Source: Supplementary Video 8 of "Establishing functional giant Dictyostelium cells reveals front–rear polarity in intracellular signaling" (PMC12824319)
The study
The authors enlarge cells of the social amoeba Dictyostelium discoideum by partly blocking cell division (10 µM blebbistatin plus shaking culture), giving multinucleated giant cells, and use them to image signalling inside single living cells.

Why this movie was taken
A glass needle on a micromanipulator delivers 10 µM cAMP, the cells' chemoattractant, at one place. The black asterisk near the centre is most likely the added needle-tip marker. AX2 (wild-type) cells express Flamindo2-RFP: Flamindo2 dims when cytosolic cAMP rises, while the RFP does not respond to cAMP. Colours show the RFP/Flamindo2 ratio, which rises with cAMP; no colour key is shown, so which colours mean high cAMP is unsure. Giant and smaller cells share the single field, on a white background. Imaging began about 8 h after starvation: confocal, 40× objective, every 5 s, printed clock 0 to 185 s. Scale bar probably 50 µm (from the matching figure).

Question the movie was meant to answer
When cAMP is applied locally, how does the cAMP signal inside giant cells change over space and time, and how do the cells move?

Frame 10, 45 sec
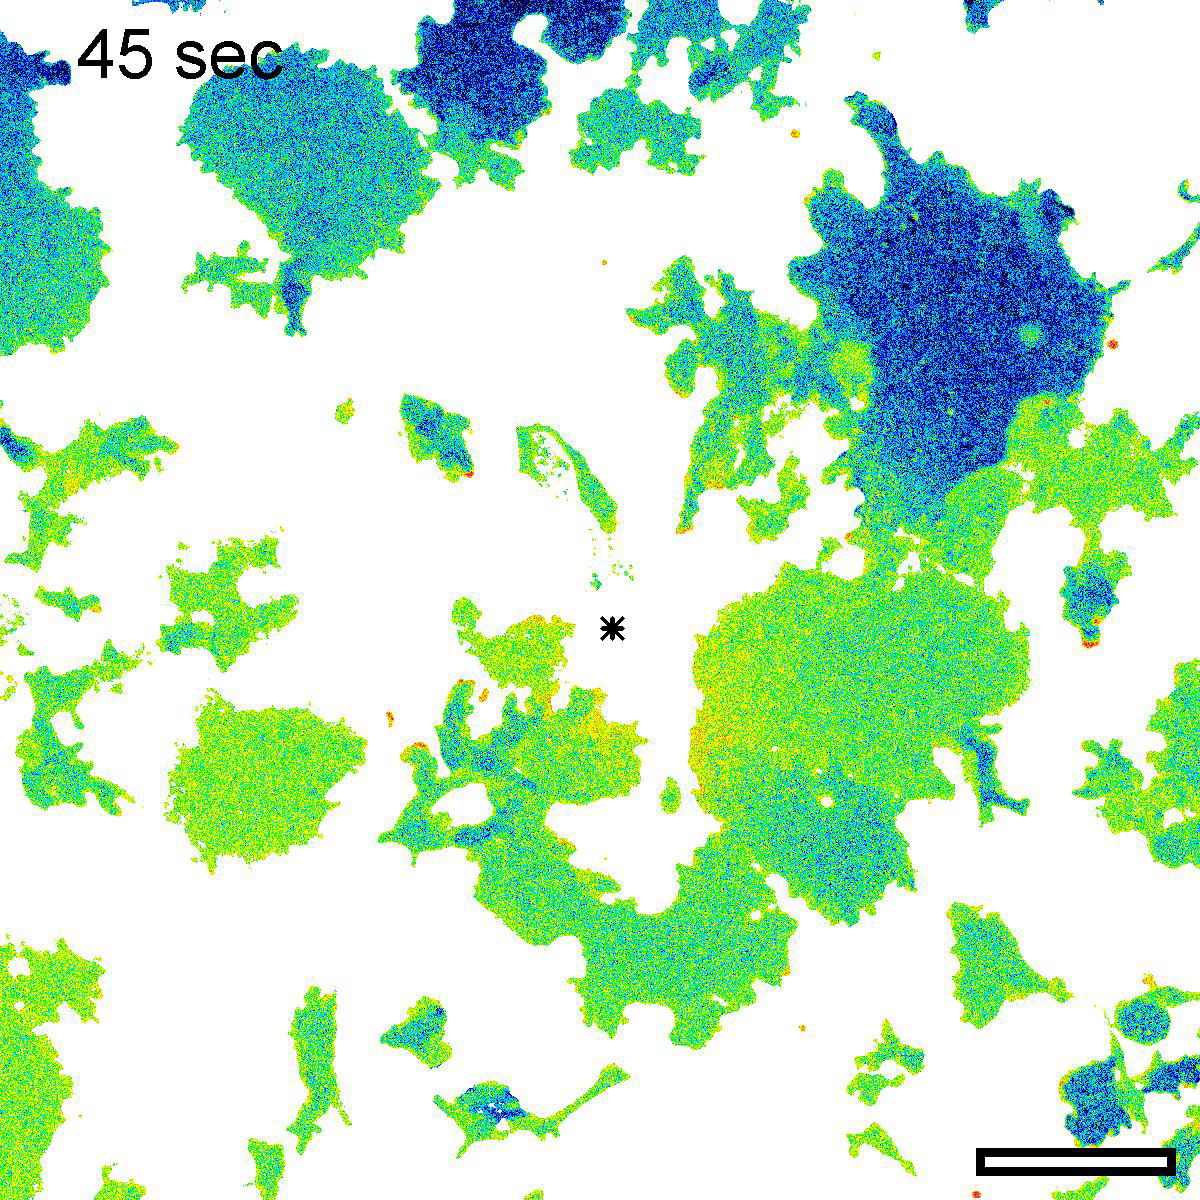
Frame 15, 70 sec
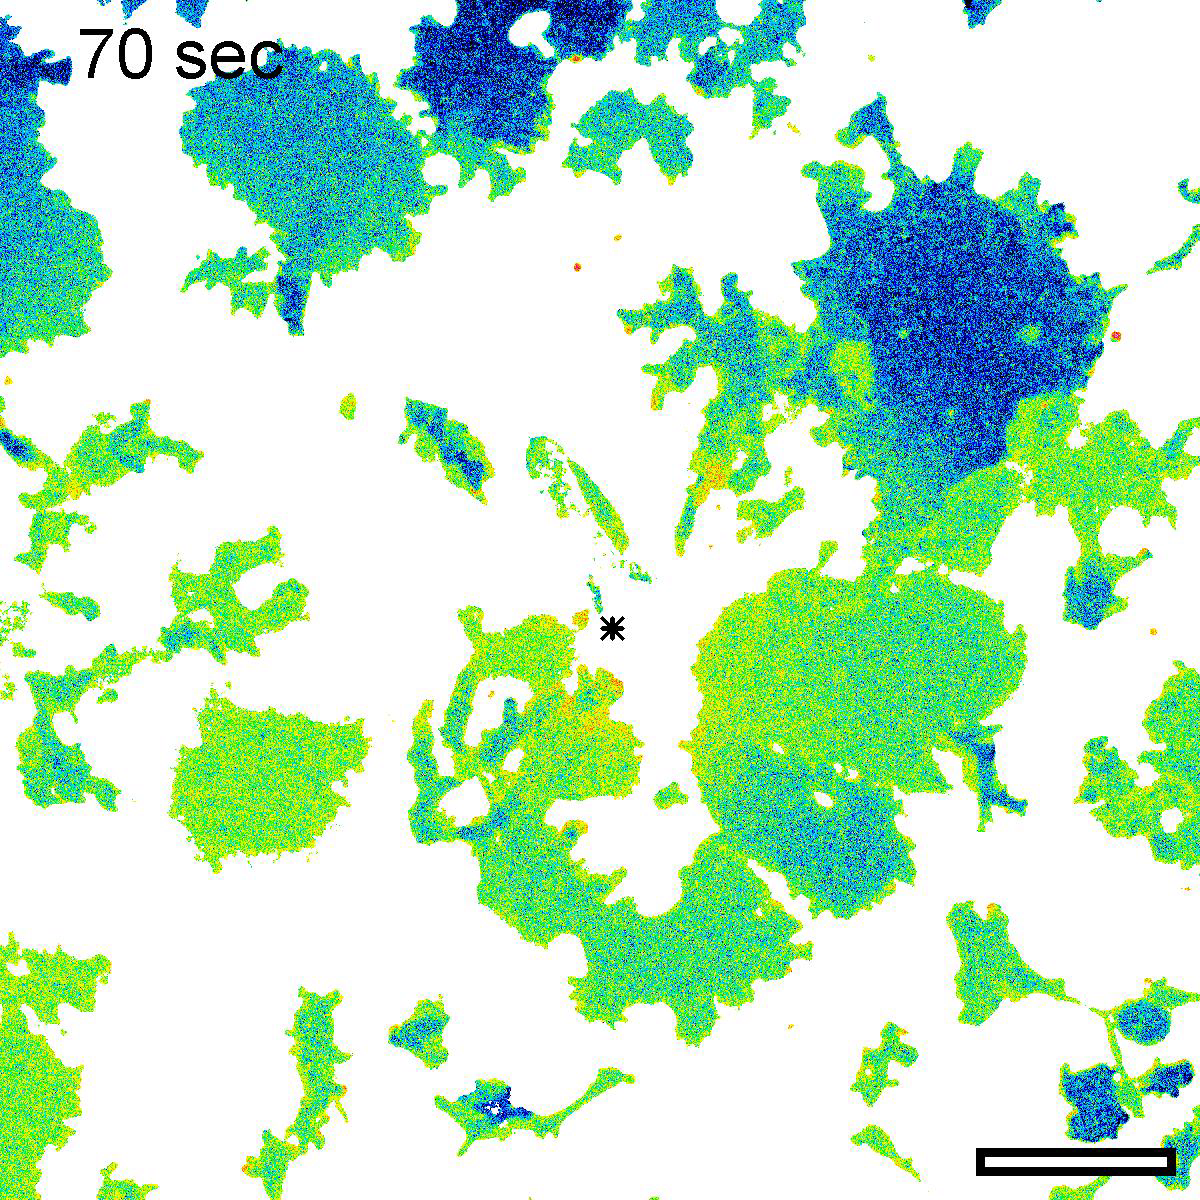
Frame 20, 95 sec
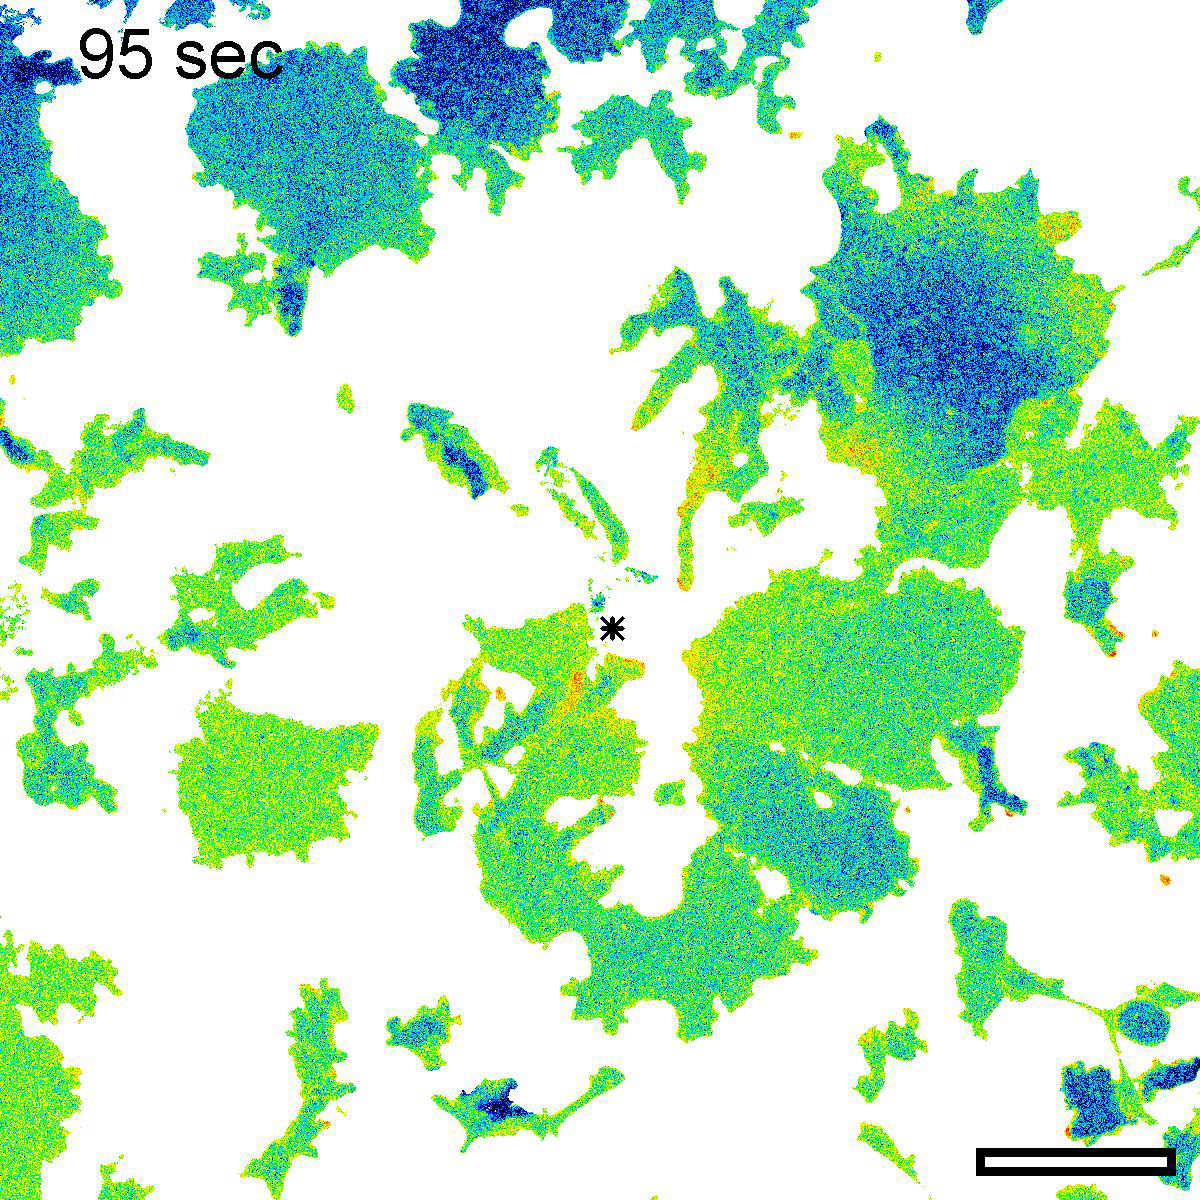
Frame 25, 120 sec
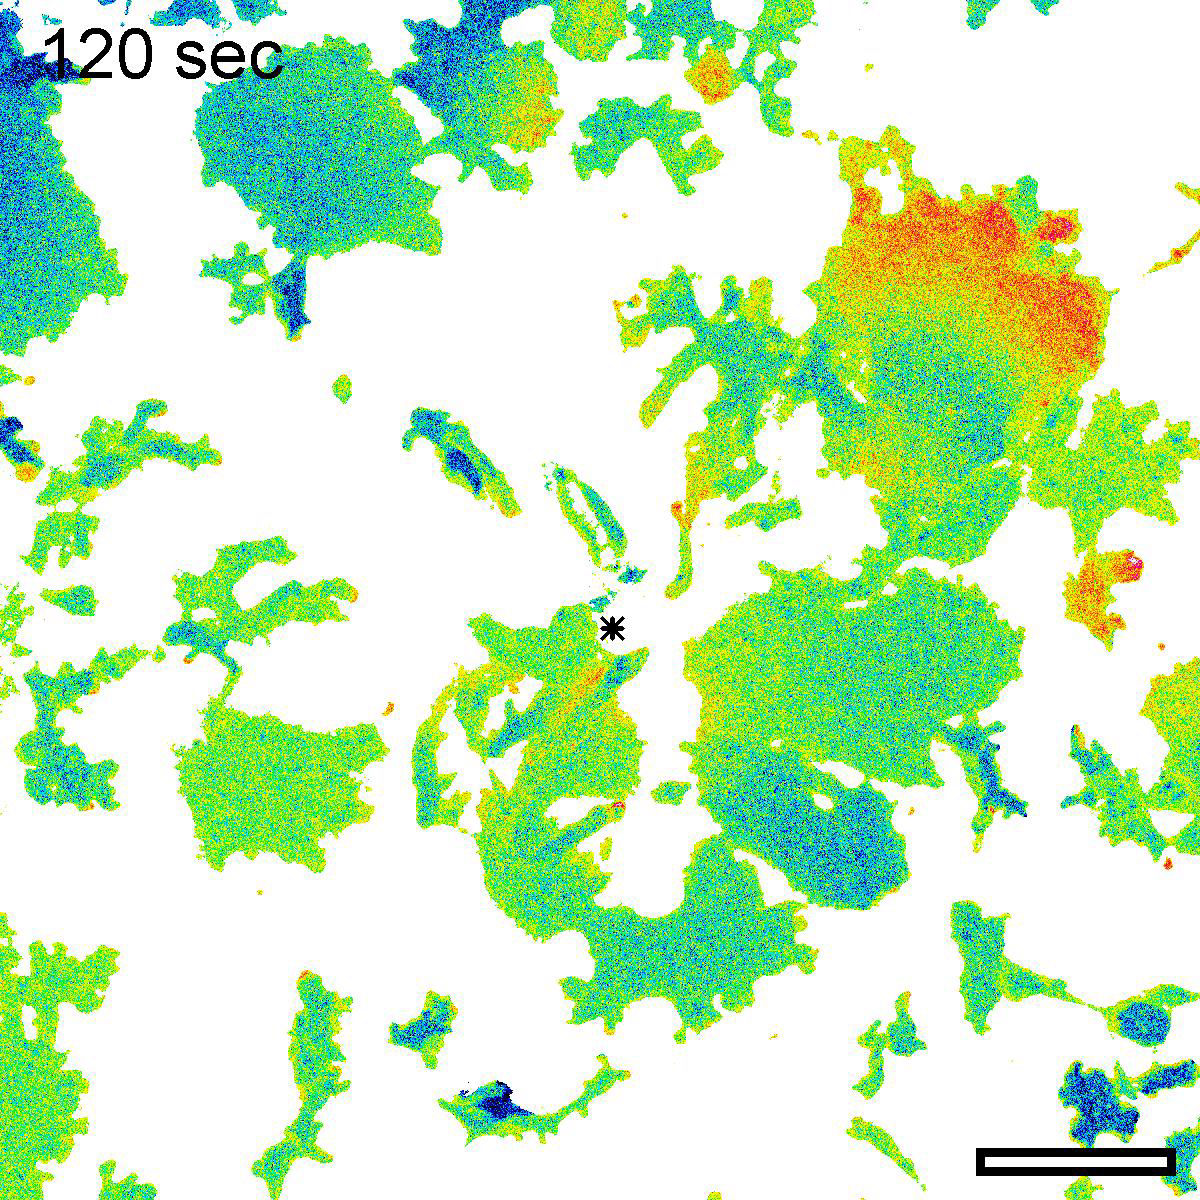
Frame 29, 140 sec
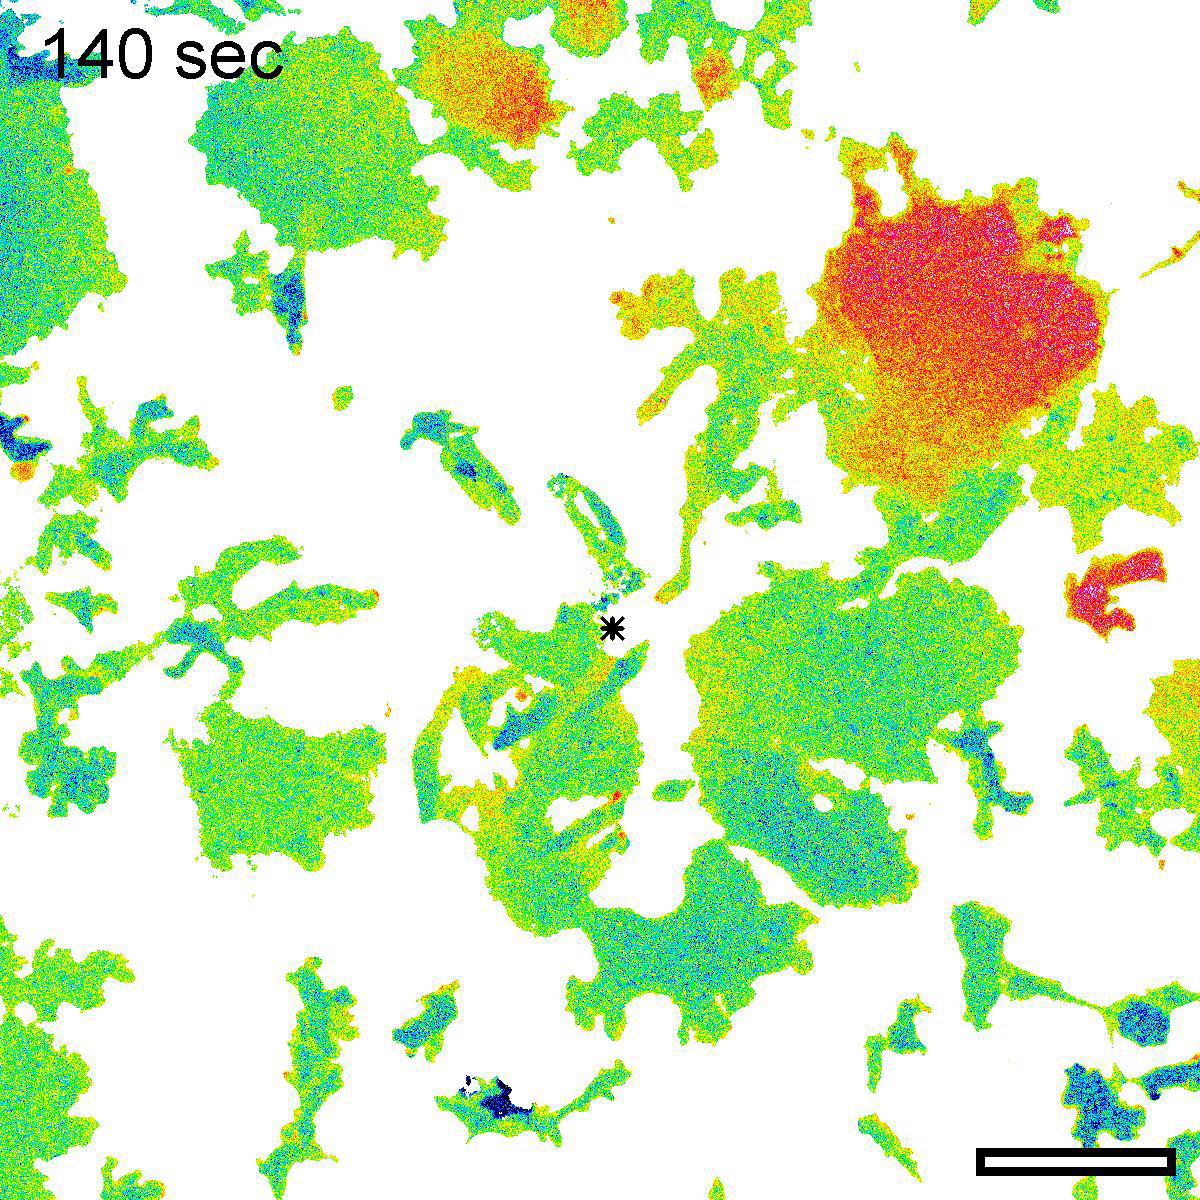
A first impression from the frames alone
The end that responds first to the needle stalls, while the opposite end ignites. Seen: the needle-facing end starts rising at about 40 s but plateaus at an intermediate ratio through about 120 s. The far margin starts about 30 s later, overtakes it by 100-105 s and reaches the strongest level. Early onset on the presumed high-dose side therefore goes with the weaker local response. Inference: two separable processes may be at work: a graded receptor-driven response near the source that adapts, and a self-amplifying relay at the less exposed end, perhaps helped by a rear-biased adenylyl cyclase pool. A wave arriving from outside the field on the far side is a serious alternative.

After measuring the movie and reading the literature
Far end of giant cell outshines needle-facing end
In one giant amoeba, the end facing a cAMP-filled needle brightened first but in small steps, while the opposite end started about 25 seconds later and became the brightest, most likely because an ordinary cAMP wave was crossing the field from that far side.

The sequence is real, in one giant cell and one event. The cell's signal falls for 30 s. At 45-60 s a rise of about one colour-bar step appears at the pole facing the needle and nowhere else in the giant. Four of five other boxes within 60 um of the needle also rise slightly then, one falls, and only 1 of 20 distant non-giant boxes rises. This first phase is probably due to the needle, though no dye or buffer control tests that. The near pole pauses, ramps to 5.0 by 95 s and holds to about 110 s. The far margin starts about 25 s later, draws level at 95 s and peaks at 9.6 against 8.2. The near pole's pulse is thus smaller and stepped, not stalled.

What drives the far margin cannot be settled here. No movie opened maps the dose, isolates the giant or images adenylyl cyclase. The better-supported reading is a relay wave. Nine of 20 distant non-giant boxes pulse as well, but none of the five nearest the needle does. Half-rise times fit a plane sweep from the north-east (R2 0.89) better than spread from the giant's own margin (0.66-0.74), and not at all distance from the needle (0.06). The plane fit has one extra parameter and the boxes were hand-placed. Against it, 0 of those nine cells starts before the giant's far margin, so the wave's outside origin is inferred and the giant could be the source. Sweep fits inside single cells are weak. Eleven of the 20 distant boxes do not pulse, so silence near the needle need not mean refractoriness.

The repositioned-needle recording does not repeat the sequence (0 of 1). There the needle end led and was strongest at 450-550 s. Its far end ignited alone at about 840 s, after four groups of cells on that side had risen at 740-815 s. In that movie, far-end ignition did follow an outside wave.

The source paper partly shows this. Fig. 4b marks increases at both ends, and the text says synthesis could start at either end. The captions say it initiates near the stimulus, which in this cell describes only the small early phase. I found no timing, amplitude or field analysis there. Supplementary Fig. 10 shows a spontaneous, needle-free giant. Adaptation and rear cyclase are established but untested here. What is left is a caution: among relaying neighbours, a needle experiment can mix two stimuli.

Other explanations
- Self-ignition of the less exposed end, perhaps from a rear adenylyl cyclase pool: about 15%. For: the giant's north-east margin is the earliest strong riser in the frame (0 of 9 others precede it). Against: plane sweep fits better than spread from that margin; in Video 10 the far-end event follows outside cells. Cyclase was not imaged.
- The same outside wave, with the near end's pulse reduced by standing needle cAMP: about 10% as a separate claim. For: 0 of 5 near-needle boxes pulse. Against: 11 of 20 distant boxes do not pulse either, so silence is not centred on the needle; dose unmapped.
- Neighbour overlap or thin tail as main cause of the near-end plateau: about 5%. For: plateau near the neighbour's level. Against: rise starts inside the tail, noise falls, level returns to 2.5 after the pulse.
- Source-paper reading, synthesis starts at the site of stimulation: fits the small early phase in this cell and the 450-550 s event in Video 10, not the strongest rise here.

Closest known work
PMC12824319 (opened; source) is nearest: same cell, increase marked at both ends. Left as new: order, 25 s lag, crossover, relative height, and the field-wide sweep.
PMC3795335 (opened passages): adenylyl cyclase stays adapted under continuous cAMP and adapted cells are transiently refractory; populations and single cells, not two ends of one cell.
PMC5445419 (opened passages): cyclase protein and mRNA at the rear of polarized cells; no cytosolic cAMP timing.
PMC4938087 (opened passage): refractory period of relay; not within one cell.
PMC10027319 (opened passages): cAMP waves crossing fields 6-8 h after starvation; no needle or giants.
PMC10865387, PMC6478855: search results only.

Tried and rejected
- Edge bias: about 1 step in outer pixels, too shallow.
- Colour ceiling: peaks 9.6-10.5 of 12, not clipped.
- Global fade: early fall is field-wide, but the rises are local.
- Same giant in Videos 8 and 10? Side-by-side images do not settle it, so a fixed strong side was not tested.
- Hard stall to 120 s: rejected; pauses at 55-65 s and 95-110 s.
- First tail box at (870,505) stayed near 6 to the end, probably another cell; dropped.
- In a check the onset search starts at 60 s, so its 80 s value for the needle end is the second ramp, not the first; onset is taken from a check. The small eastern cell had too few pixels there; it is seen turning red at about 110-125 s.

